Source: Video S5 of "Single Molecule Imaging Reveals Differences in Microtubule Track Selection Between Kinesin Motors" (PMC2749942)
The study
The authors image single fluorescent kinesin motors from several families in living cells by TIRF microscopy, together with markers of microtubules, to test how each motor uses the different microtubules present in a cell.

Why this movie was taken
It is the two-colour recording for the Kinesin-3 motor KIF1A. It shows the periphery of a live COS cell coexpressing KIF1A(1-393)-3xmCit, a truncated, constitutively active dimeric motor tagged with three yellow fluorescent mCitrine proteins, and mCherry-tubulin, which labels microtubules. The two channels are overlaid in one panel. The caption does not give the colours; motor green and tubulin red is inferred from the companion movie. Illumination was set for deeper penetration (about 500 nm) and imaging was at room temperature (18–21°C). The printed clock runs from 0.0 to 9.9 s over 100 frames, about 0.1 s apart. A yellow scale bar is drawn, but its length is not stated.

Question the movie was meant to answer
Where are the KIF1A motor signals relative to the labelled microtubules, and how, if at all, do they change position over time?

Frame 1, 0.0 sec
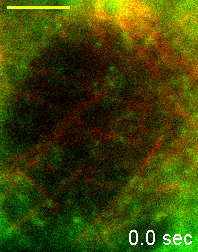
KIF1A(1-393)-3xmCit is a kinesin-3 motor reduced to its working parts: two ATP-burning heads joined as a dimer, without the tail that would regulate it or hold cargo. Such dimers normally bind a microtubule from the cytoplasm, step toward its plus end and fall off. In COS cells most plus ends point outward, though polarity cannot be read here. Known kinesin-3 speeds, around a micrometre per second or more, would give roughly 0.1 µm of travel per frame, so ten seconds can cover whole runs. The experiment asks which microtubules these motors use, since tracks in one cell differ in stability and tubulin modification, and kinesin-1 is known to favour a subset.

At the start, microtubules cross the thin periphery as faint oblique mCherry-tubulin lines, clearest where background is low. The motor, taking the inferred channel assignment, forms a few weak spots among or beside these lines, with brighter, sometimes elongated patches toward one margin in the close-up. Much of its signal is diffuse, probably unbound motor plus out-of-focus light admitted by the deep illumination. Some spots are probably track-bound dimers, but overlap is ambiguous at this noise level, and one frame cannot separate walking from stationary or drifting motors.

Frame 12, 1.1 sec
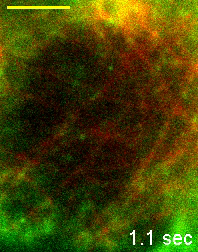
Over this first second, the KIF1A motors turn over much faster than their tracks. The main oblique microtubules, and a curved one near the lower margin, keep roughly the same courses, although their contrast flickers. Most motor spots, by contrast, appear, vanish or turn up elsewhere within a few tenths of a second. Some briefly coincide with mCherry-tubulin: one lies on a long oblique microtubule at 0.2 s, and motor signal on the curved one at 0.2–0.6 s shifts toward its upper-left end. That fits dimers landing, moving and detaching, but the shift comes in uneven jumps and is weak after 0.2 s, so several motors binding in turn, or noise, could produce it. I do not count it as a directed run.

One weak spot in the upper central region is an exception: it is present throughout, from 0.0 to 1.1 s, without measurable displacement. A motor walking at usual kinesin-3 speed should have left that place, so this is probably a stalled or non-specifically held motor. No preference among microtubules is apparent yet.

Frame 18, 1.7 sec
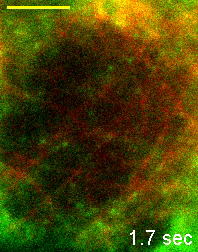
KIF1A motors keep exchanging with the microtubules faster than the microtubules themselves change. In the lower left, an oblique microtubule segment is clear from 1.2 to 1.6 s, with its visible lower end staying in about the same place, and then fades. It emerges within about 0.1 s, too quickly for polymerisation, so its changing visibility is more likely noise or small shifts in depth.

Motor signal overlaps the upper part of this segment at 1.2 s but not clearly afterwards, which fits a brief encounter or chance overlap. From 1.5 to 1.7 s several motor spots lie on or beside the neighbouring microtubule of opposite slant. One of them can be recognised at both 1.6 and 1.7 s in nearly the same place, as a bound dimer would be; two frames are too few to tell slow stepping from a pause. The spacing of the others changes too irregularly to assign a run or a direction.

The upper central spot stays put in every frame to 1.7 s, which strengthens the case for a held or stalled motor rather than repeated binding. It is not representative of the more transient spots.

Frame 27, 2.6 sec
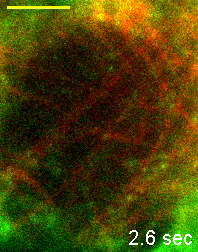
KIF1A motors gather along a dim microtubule at the left side, while the tracks stay in place. From 1.8 to 2.4 s several motor spots line up there; averaging the mCherry-tubulin over the frames so far shows a faint line beneath them. One, bright at 2.3 and 2.4 s, follows signal slightly farther right along this line at 2.1 s, so it could be a dimer that arrived by stepping, or a new landing. A second, farther right on the same line, stays nearly in place from 2.1 to 2.3 s. The motor near the lower-left microtubules holds its position from 1.7 to 1.8 s and is gone by 2.0 s. Such short stays fit binding followed by detachment, although loss of focus is possible.

The long oblique microtubule and the one descending through the lower left stand out better by 2.6 s, along courses already partly visible, so this is probably improved contrast rather than growth. The oblique one carries no distinct motor spot then; with motors this sparse, that does not show that KIF1A avoids it. The upper central motor is still in place and has been there in every frame, again favouring a held motor over repeated binding.

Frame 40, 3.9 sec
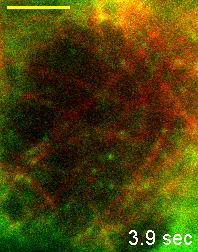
A KIF1A motor now makes the best candidate run so far, on the curved lower-left microtubule. One motor sits near the upper part of this track at 3.0 and 3.2 s and fades by 3.4 s. Separately, a spot appears lower on the track at 3.3 s and lies a little nearer the upper-left end in every frame to 3.7 s, covering about a sixth of the scale bar in 0.4 s. One dimer stepping along the microtubule would give this ordered sequence, and so would a short slide by diffusion, which this same construct shows in vitro for events under a second (PMC2661964). The jump in signal toward the upper-left end by 3.8–3.9 s is too large for the same motor to have walked it. If the dimer was walking, the plus end of this track lies toward the upper left. By 3.9 s elongated motor signal also lies along the neighbouring segment of opposite slant.

The motors in the lower centre at 3.7–3.9 s seem to have no track, but averaging the mCherry-tubulin over the frames so far shows faint microtubules beneath them. The one that holds its place from 3.7 to 3.9 s is therefore probably bound rather than stuck. The upper central spot is lost within one frame after 2.6 s. A dimer carries up to six mCitrines and tends to bleach stepwise, so this abrupt loss favours detachment.

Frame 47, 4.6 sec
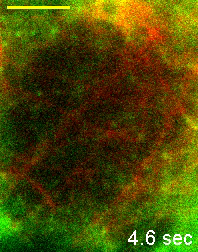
KIF1A motors gather briefly on a dim microtubule in the lower centre, then disperse. Of the spots there at 3.9 s, the brightest is lost by 4.0 s, while a neighbour brightens and shifts only slightly left to 4.2 s. By 4.1 s it is one of about four motors in a row, gone by 4.4 s. Averaging the mCherry-tubulin over the frames so far reveals a shallow arched microtubule running beneath this row, too faint to see in one frame. These dimers are therefore very probably sharing a track, which weakens the idea that motors here are merely held non-specifically. Apart from the slow neighbour, the spots' brightness and spacing shift too much between frames to tell stepping from new binding.

On the lower-left tracks, motor signal leaves the upper part of the curved microtubule after 4.0 s. Two spots lie along the segment of opposite slant at 4.2 s, but neither microtubule carries a distinct spot at 4.6 s. Both tracks keep their courses, so this clearing probably reflects motors detaching, moving on or bleaching, not loss of the track.

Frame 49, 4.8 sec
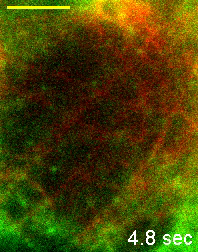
KIF1A motors are back on the curved lower-left microtubule within 0.1 s of it looking clear, so that track was still available for binding. Motor signal overlaps its middle at 4.7 s, and at 4.8 s there is weak signal both at that site and farther down, toward the lower-right end. The gap between them is about a quarter of the scale bar, faster in a single frame than kinesin-3 normally walks unless that bar is very short. With signal still at the first site, separate motors or noise are more likely than one moving dimer. It gives no polarity.

A distinct motor spot also appears at 4.8 s in the gap between the two lower-left tracks. It has no visible microtubule beneath it in that frame, but it lies on the faint arched microtubule that carried the row of motors at 4.1 s, so it is probably a dimer landing there. Another motor, below the curved track, is in the same place at 4.7 and 4.8 s, too short a time to call it paused. The tracks keep their courses while their contrast varies.

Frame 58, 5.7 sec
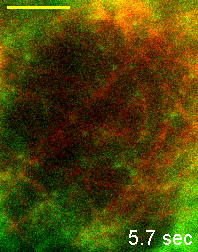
KIF1A motors return to particular microtubule sites, and one probably travels along the faint arched microtubule. Right of the lower centre, a motor on this arch is distinct from 5.0 to 5.3 s and shifts slightly left. It is lost from view at 5.4–5.5 s, and a motor lies farther left on the same line at 5.6 and 5.7 s. The positions fit one steady leftward run of about a quarter of the scale bar in 0.7 s, better than holding at one site. The two-frame gap still leaves room for a second motor landing ahead of the first.

Near the lower-right end of the curved lower-left microtubule, motor signal is present at 5.1 s, absent at 5.2 s when the mCherry-tubulin line is especially clear, and back as a distinct spot at 5.6 s. Separate motors binding in turn would explain this, though noise or focus may contribute. By 5.7 s weak motor signal forms an oblique band meeting that end; a microtubule along this course shows when the mCherry-tubulin of the frames so far is averaged, so these motors are probably on it. The elongated upper-central motor signal at 5.6 s could be blur from movement or two close motors, but it is gone by 5.7 s. A motor then lies near the upper end of the visible oblique microtubule, too far away to link confidently.

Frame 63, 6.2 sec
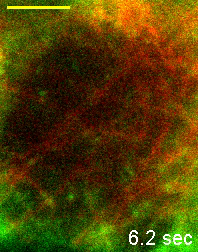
KIF1A motors now linger near the lower-right end of the visible curved microtubule, where the track of opposite slant meets it. The oblique band of motor signal there breaks into patches at 5.8 s and two neighbouring spots at 5.9 and 6.0 s. One patch remains at 6.1 and 6.2 s, when the mCherry-tubulin line can be followed down to it. This strengthens the case for engagement with labelled track. Motor signal has stayed near this junction since 5.5 s, longer than a walking dimer would need to cross it, as a paused dimer or rebinding would. In other systems, kinesins can pause where microtubules cross or at microtubule ends; either is possible here, but the visible end may simply be where the line dims.

Other motors are more fleeting: a bright one farther down and left is distinct at 5.9 s, and one right of the junction stands out at 6.2 s. Neither has an obvious track in its own frame, but both lie on faint microtubules that appear when the mCherry-tubulin of the frames so far is averaged. The long oblique microtubule is clearer by 6.2 s but carries no distinct motor.

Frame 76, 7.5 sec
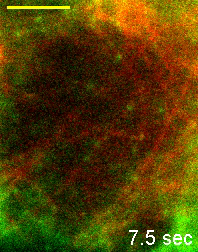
KIF1A motors return to the middle of the curved lower-left microtubule after leaving the junction near its lower-right end. The junction patch is weak by 6.4 s, and motor signal lies higher along the track at 6.5–6.7 s. A distinct motor is on the upper part at 7.0 s, on the middle at 7.1 s and farther toward the lower right at 7.2 s. It then hardly moves to 7.4 s, before faint signal appears well beyond it at 7.5 s. The order points to the lower right, but two large jumps around a standstill are unlike steady walking. Successive binding, or a dimer sliding on the lattice, fits better, so I assign no polarity.

Elsewhere, a motor right of centre holds its place from 6.9 to 7.5 s, brightest at 7.3 s, while its neighbour at 7.1 s is lost. Seven frames in one place make it paused or held; it lies at best at the edge of a faint track. A dimmer motor in the lower centre appears at 7.1 s and creeps down and left by about a twentieth of the scale bar to 7.5 s, along a faint microtubule revealed by averaging the mCherry-tubulin so far. It may be a slowly stepping dimer, but the shift is only about half a spot width. The long microtubule curving down the right side is clear at 7.3 s without a distinct motor on it, too brief an absence to show avoidance.

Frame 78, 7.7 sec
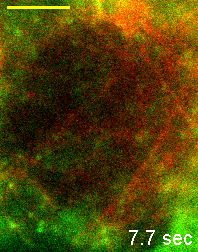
A KIF1A motor lands back on the curved lower-left microtubule, while another begins to advance evenly elsewhere. In the upper right, at the inner edge of the bright margin, a weak motor spot moves toward the lower right by a small, similar amount in each frame from 7.5 to 7.7 s, along a microtubule band. That is how a dimer taking successive steps should look, although three frames are still few.

On the curved microtubule, a distinct motor spot sits on the mid-track at 7.6 s, up-left of the faint position at 7.5 s, so a second dimer has probably bound. By 7.7 s motor signal overlaps the clearer mCherry-tubulin line farther toward the lower right. That could be a step, but weaker signal was already there at 7.6 s, so successive binding remains as likely.

Below this track, an oblique band of motor signal at 7.6 s gives way to several separate spots at 7.7 s, probably motors entering focus or binding dim tracks. The motor right of centre keeps its place to 7.6 s and fades almost to background by 7.7 s, through detachment, bleaching or blinking. The long right-hand microtubule is then clear but carries no distinct motor.

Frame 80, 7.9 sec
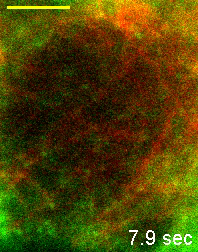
The KIF1A motor in the upper right keeps advancing along its microtubule, giving the first traceable run. It lies one more small, even shift toward the lower right at 7.8 s and, dimmer, another at 7.9 s, in line with its positions since 7.5 s. Several motors landing by chance would hardly produce such equal spacing in consecutive frames, so this is most simply one dimer walking.

On the curved lower-left microtubule, the mCherry-tubulin line is sharp at 7.8 s and carries no distinct motor. By 7.9 s a weak motor spot lies near its lower-right part, slightly beyond the overlap seen at 7.7 s. Detachment followed by a new landing fits as well as one dimer that dimmed, so the polarity of this track stays open.

On the track of opposite slant, an elongated motor patch lines up with the upper end of the visible segment at 7.8 s. It lies up-right of a spot seen at 7.7 s, but the signal at 7.9 s is weaker and partway back, which argues against a steady one-way run and favours separate binding events, back-and-forth sliding or noise.

Below these tracks, one bright motor barely moves from 7.7 to 7.8 s and is lost by 7.9 s, while its neighbours are already gone by 7.8 s. Brief binding, focus loss or bleaching could each explain this turnover.

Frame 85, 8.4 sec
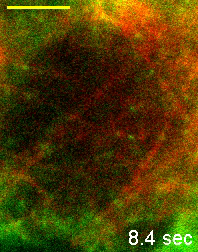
The KIF1A motor in the upper right completes a directed run. It is distinct in each frame from 8.0 to 8.3 s, still moving toward the lower right, and is lost at 8.4 s. Since about 7.5 s it has covered roughly a sixth of the scale bar at a nearly constant speed, close to 0.2 bar lengths per second, along a mCherry-tubulin band. If its spot is diffraction-limited, about 0.3 µm wide, that is roughly 0.6–0.9 µm per second. This is the order of the 1.4 µm per second measured for this construct in vitro (PMC2661964). Steady one-way travel for nearly a second fits a walking dimer better than diffusion, and places this microtubule's plus end probably toward the lower right.

On the lower-left segment of opposite slant, a distinct motor sits near its upper end at 8.0 and 8.1 s, slightly down-left of the 7.9 s signal; weaker, broader signal lies farther up-right by 8.3–8.4 s. This back-and-forth order fits successive binding or sliding, not a one-way run. By 8.4 s this segment lines up with the long oblique microtubule, so the two may be one track. The weak motor on the curved microtubule does not advance after 7.9 s.

Right of centre, a motor is again distinct from 8.0 to 8.4 s at the site held until 7.6 s, so the earlier one may only have blinked, or the site captures motors repeatedly. A second, brighter motor appears below it at 8.4 s, too far away to be one step of the first.

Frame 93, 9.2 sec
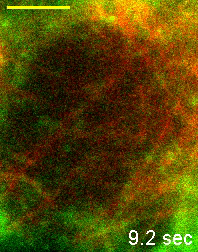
KIF1A motors keep visiting the lower-left tracks, without a sustained run. On the curved microtubule, weak motor signal lies near its lower-right end at 8.5–8.6 s, with a second patch farther along at 8.6 s, and sits at or just past the end of the visible mCherry-tubulin by 8.8–8.9 s. It is lost by 9.1 s. Two patches in one frame mean that more than one motor, or noise, is involved, so this sequence toward the lower right is weak evidence for walking. It also runs opposite to the clearer up-left sequence on this track at 3.3–3.7 s. Motor signal is back on the mid-track at 9.1 s and slightly farther lower right at 9.2 s, probably from a newly bound motor. Polarity therefore stays open; two antiparallel microtubules lying together are also possible.

On the segment of opposite slant, the motor shifts down-left by 8.5 s and is gone by 8.8 s, but at 9.0 s several motors lie along these oblique tracks, one of them bright. They are mostly lost by 9.1–9.2 s, so dimers load these microtubules and leave within a few tenths of a second. The brighter motor right of centre is lost after 8.4 s; a different one nearer the centre holds still at 8.7–8.8 s, then disappears.

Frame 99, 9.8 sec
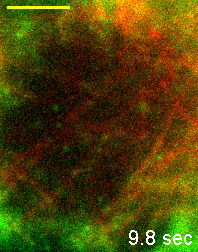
KIF1A motors keep reoccupying the curved lower-left microtubule, in an order that does not favour steady travel. Motor signal lies along its middle at 9.2 s, then weakly near both its upper and lower-right ends at 9.3 s. It is back on the middle at 9.5 s, lies higher up at 9.6 s, and sits faintly near the lower-right end at 9.7–9.8 s. That last shift is over a third of the scale bar in one frame, probably too far for one stepping dimer, so several motors binding in turn fits better. Polarity of this track stays open.

One motor left of the lower centre occupies the same site at 9.2–9.4 s and again at 9.6–9.8 s. No track lies beneath it even when all the mCherry-tubulin so far is averaged, so unlike most motors here it is probably held non-specifically. Focus change, blinking or rebinding could explain the gap. At 9.8 s another motor lies beside the clear right-hand microtubule, perhaps bound to it or to a dimmer neighbour; that microtubule has received motors too, though fewer per length than the curved one. The movie thus supports mostly transient KIF1A contact with many labelled microtubules, with a rare traceable run such as the one in the upper right at 7.5–8.3 s.

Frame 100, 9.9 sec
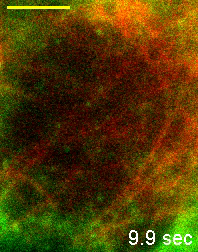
KIF1A motors leave the curved lower-left microtubule without a distinct spot as the movie ends. Its mCherry-tubulin is sharp again, while the motor signal near its lower-right end at 9.8 s has faded into the background. Detachment, bleaching or focus loss could explain this; the track itself remains.

Other motors also turn over. The one beside the right-hand microtubule is lost, although that track is still clear, and a spot appears in the upper centre, too far from any previous one to be a step. The motor left of the lower centre dims but stays at its site, as do weaker spots above it and near the lower centre, none on a clear track.

Motors without a track in a single frame are less exceptional than they look: over the whole movie, most transient motor spots fall on microtubules that appear when the mCherry-tubulin frames are averaged, about twice as many as expected by chance. The movie therefore supports brief KIF1A binding to many persistent microtubules, with one clear directed run and a few candidates. It does not fix the polarity of most tracks, or how strongly KIF1A prefers one over another.

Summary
KIF1A(1-393)-3xmCit dimers lack the regulatory and cargo-binding tail; in vitro they walk at about 1.4 µm per second for about a micrometre, and also make short diffusive contacts under a second (PMC2661964). Here the mCherry-tubulin tracks kept their courses for 9.9 s, their changing contrast probably reflecting noise or focus, while most motor spots turned over within tenths of a second. Single frames hide many microtubules: averaging the tubulin reveals faint ones, such as a shallow arch in the lower centre and a line at the left side, and motors line up on both (4.1 s and 1.8–2.4 s). One motor in the upper right moved steadily along a microtubule from 7.5 to 8.3 s. Less certain runs occur on the curved lower-left track (3.3–3.7 s, toward its upper left) and on the arch (5.0–5.7 s, leftward). Elsewhere on the lower-left tracks, motors came and went in scattered order, as separate landings or sliding would give. A few held their place, notably the upper central one, present in every frame to 2.6 s.

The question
The motors are mostly on microtubules. Outside the two longest-held sites, about 57–68% of motor spots, depending on detection threshold, fall on tubulin lines in the averaged image, against about 27% when the same spots are displaced slightly. Leak of tubulin signal is unlikely to explain this: the spots are transient, and the faint arch carries more of them per length than the brighter right-hand microtubule. Nearly every mapped microtubule carried more spots than its surroundings. Most contacts are brief, but motors can move along the tracks: the 7.5–8.3 s run covered about a sixth of the scale bar at nearly constant speed, roughly 0.6–0.9 µm per second if the spot is diffraction-limited, and shuffling the frames never produced so good a path. The candidate runs would be about twice as fast. Polarity can be suggested only for the run's own track, and typical speed and run length cannot be measured from so few runs.

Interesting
1. One steady run stands beside many short, irregular contacts. This truncated dimer is known to be weakly dimerised and to mix diffusive with processive motion (PMC2661964, PMC9364601), so both behaviours may be real here; confidence in the run is high, in diffusion low. Faster imaging, compared with a dimer stabilised by a leucine zipper, would test this.

2. KIF1A uses many microtubules, but unevenly. The curved lower-left track received about twice as many spots per length as the long right-hand one, at similar noise, yet the right-hand one still had about twice the density of its surroundings. Confidence in broad use is high, in a real preference low. Longer recordings, then staining the same cell for tubulin modifications, would test whether landing rate follows microtubule type.

3. Some motors stay put with no track, or only the edge of one, beneath them even in averaged tubulin (upper centre to 2.6 s; right of centre 6.9–7.6 and 8.0–8.4 s; left of the lower centre 9.2–9.9 s with gaps). They are probably held non-specifically; persistence is secure, cause uncertain. Nocodazole depolymerisation of the tracks and a non-binding motor mutant could separate binding to unseen microtubules from sticking.

